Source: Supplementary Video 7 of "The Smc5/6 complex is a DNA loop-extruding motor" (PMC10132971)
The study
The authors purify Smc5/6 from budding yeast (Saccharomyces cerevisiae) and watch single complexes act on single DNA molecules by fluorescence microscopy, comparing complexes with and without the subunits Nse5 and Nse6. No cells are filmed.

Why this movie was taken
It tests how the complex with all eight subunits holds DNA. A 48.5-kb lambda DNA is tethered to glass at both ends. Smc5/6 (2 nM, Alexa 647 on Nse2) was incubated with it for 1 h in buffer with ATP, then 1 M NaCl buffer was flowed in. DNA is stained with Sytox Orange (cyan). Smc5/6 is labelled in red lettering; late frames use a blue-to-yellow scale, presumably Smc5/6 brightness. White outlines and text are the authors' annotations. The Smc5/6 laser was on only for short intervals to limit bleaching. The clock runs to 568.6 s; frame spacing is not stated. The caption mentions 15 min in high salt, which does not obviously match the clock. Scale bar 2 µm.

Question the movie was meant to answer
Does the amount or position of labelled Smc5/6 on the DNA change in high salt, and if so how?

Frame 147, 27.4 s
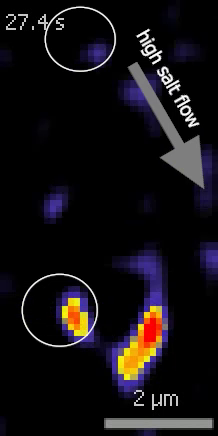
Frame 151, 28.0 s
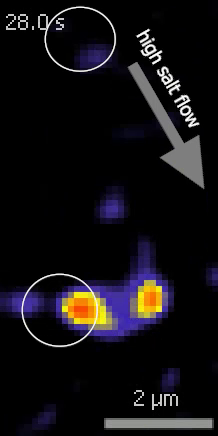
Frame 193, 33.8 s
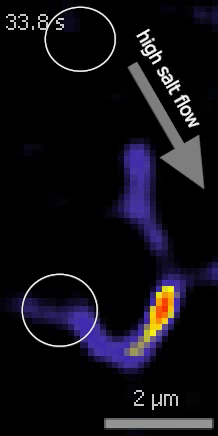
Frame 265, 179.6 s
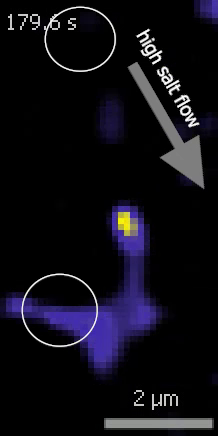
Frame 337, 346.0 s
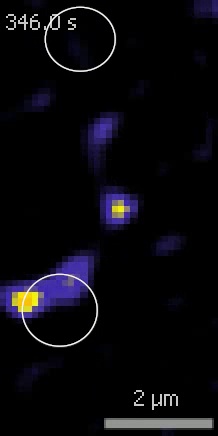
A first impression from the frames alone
Three-armed Smc5/6 shapes with a downstream tail suggest a loop or bridge surviving 1 M NaCl. Seen: at 32.2 s a bright node has one arm toward the lower anchor, one toward the upper arm and a short tail pointing downstream. Similar tailed or triangular shapes recur at 179.6, 184.0 and 186.2 s, and a side spur leaves the upper arm at 188.4 s. Established: a simple bowed tether gives a smooth arc, whereas in side-flow assays a DNA loop extends downstream from its base. Inference: some salt-resistant complexes may hold two DNA segments together, not merely encircle one. Averaging of a swinging DNA during one exposure, or overlap with another molecule, could produce the same outline.

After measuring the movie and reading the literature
Three-armed Smc5/6 outlines: likely blur, bridge untested
Three-armed protein outlines appear in about a quarter to a third of images of one salt-washed DNA, but most do not recur in the same place a fifth of a second later, and a computer model of a swinging DNA without any bridge also makes them, so they are not evidence that Smc5/6 holds two DNA stretches together in strong salt.

First, the limits. Whether Smc5/6 bridges DNA here cannot be tested: DNA is not displayed during the wash, exposure is fixed, and there is no inert-label control. Everything below concerns one molecule. Outlines, counts and fixed spots are seen; blur and bridging are inferred.

Smc5/6 is a ring-shaped motor that, with Nse5/6, can stay on DNA in strong salt, probably by encircling it. The first reader asked whether three-armed outlines mean that it also clamps two stretches together.

The outlines exist. A detector finds them in 26/87 exposures before 37 s and 17/71 at 175-189 s, but settings move this to 18-43 and 5-27, and it flags only 8 of 17 exposures that I had listed by eye. Distinct images come every 0.2 s; the 32.2 s node and the 188.4 s spur are single exposures. At the middle setting 38 of 44 junctions do not recur in place in the next exposure. Six do, more than chance.

A simulated tether without a bridge gave three arms in 4-37% of frames at 100 ms exposure and 0-8% at 2 ms; another run gave 0-43%, and weak flow 0-13%. So blur can be enough in the model. But the model was not fitted and reshapes faster than the movie. Its no-bridge junctions recur in 0-9% of cases, below the movie's 6/44; its bridged junctions recur mostly in 17-40%. The movie lies between, and at the lowest threshold (up to 12/46) it overlaps the bridged range. One run lasts five to six exposures. Blending neighbouring unbranched frames made few branches (3-19%). These results speak against a pure blur account.

Overlap adds arms. Two spots stay fixed from 175 s (92% and 66% of 71 exposures), one upstream of the anchor; at 32 s an arm already runs past the anchor toward it. Opaque boxes cover both places later, for reasons not given. That they are stuck to the surface is inference.

True loops in Videos 1 and 3, in low salt and in the DNA channel, look like a lasting Y. The paper reports that salt disrupted 60/60 loops and removed 52/52 loop-extruding complexes, while 7% of 481 non-looping octamers stayed; bridging by the latter was not tested. Fig. 4i shows a side spur, undiscussed. Extended Data Fig. 7k remains unopened. The nearest paper, PMC9756111, already shows Smc5/6 linking dsDNA; only survival in 1 M NaCl would be new.

Verdict: the bridge is not supported and not excluded (about 10%). Blur with overlap is the likeliest reading (about 75%). Imaging DNA during the wash at shorter exposure would decide.

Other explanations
Salt-resistant cis bridge or small loop, about 10%. For: recurrence above chance; bridged chains in the simulation also give 3 arms (0-71% at 100 ms), with recurrence 0-50%, mostly 17-40%, so neither measure excludes it. Against: the movie's middle-setting recurrence (6/44 pooled) is lower than most bridged runs and than the true loop of Video 1 (149/412 at a longer interval, DNA channel). The paper reports that 1 M NaCl disrupted all 60 loops and that 0 of 52 loop-extruding complexes stayed (labelled hexamers in Fig. 4k). That does not test non-looping octamers, which this movie shows.
Overlap with another DNA or surface-stuck protein as the main cause, about 13%. For: the left arm at 32-35 s and the left spot lie upstream of the lower anchor; both spots are later boxed over; another DNA is in the field at the start. Against: triangles at 17.0-19.2 s occur where no fixed spot is seen. My earlier argument that the left spot is absent before 37 s was too strong: it is below the brightness cut-off in 45/46 exposures, yet a dim streak is visible.
Display noise alone, about 2%: bright nodes are well above background, though the faint 188.4 s spur may be noise.

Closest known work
Nearest: PMC9756111 (opened). Smc5/6 captures extra dsDNA in trans and compacts singly tethered DNA at low flow, inferred to be by capture of chance loop collisions (none at >=20 uL/min); puncta at 250 mM NaCl are oligomers. Same: Smc5/6 links dsDNA. Left as new, if real: survival of a link in 1 M NaCl, which I did not find in the passages read.
PMC6881171 (opened): cohesin permanent cis bridges, favoured by high ionic strength; different complex, force-measured.
PMC9684126 (opened): sliding Smc5/6 survives 500 mM NaCl, read as entrapment.
PMC10191858 (opened): Nse5/6-dependent salt-stable entrapment with a looped segment inside the complex; biochemical.
PMC13539107 (opened): cohesin and condensin bridging clusters dissolve within 10 s in 500 mM NaCl; Smc5/6 not among the complexes tested.
PMC5786502 (not opened, abstract only): cohesin second-DNA capture.

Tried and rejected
Strict skeleton detector: missed most dim cases (11/99 and 1/71), so not used. Blending neighbouring unbranched frames as a blur test: branches in only 3-19%, which counts against blending between frames and led me to simulate blur within one exposure. Weak-flow simulation: only 0-13%, against the blur account unless flow and slack suffice. Junction recurrence as a decisive test: bridged and unbridged ranges overlap, so it is not decisive. Corrected from my first report: no-bridge recurrence is 0-9%, not 0-6%; the bridged outline rate is 0-71%, not 2-71%; detector recovery is 8/17. Not run: a simulation matched to the movie's slower decorrelation; a test of branch direction against flow.

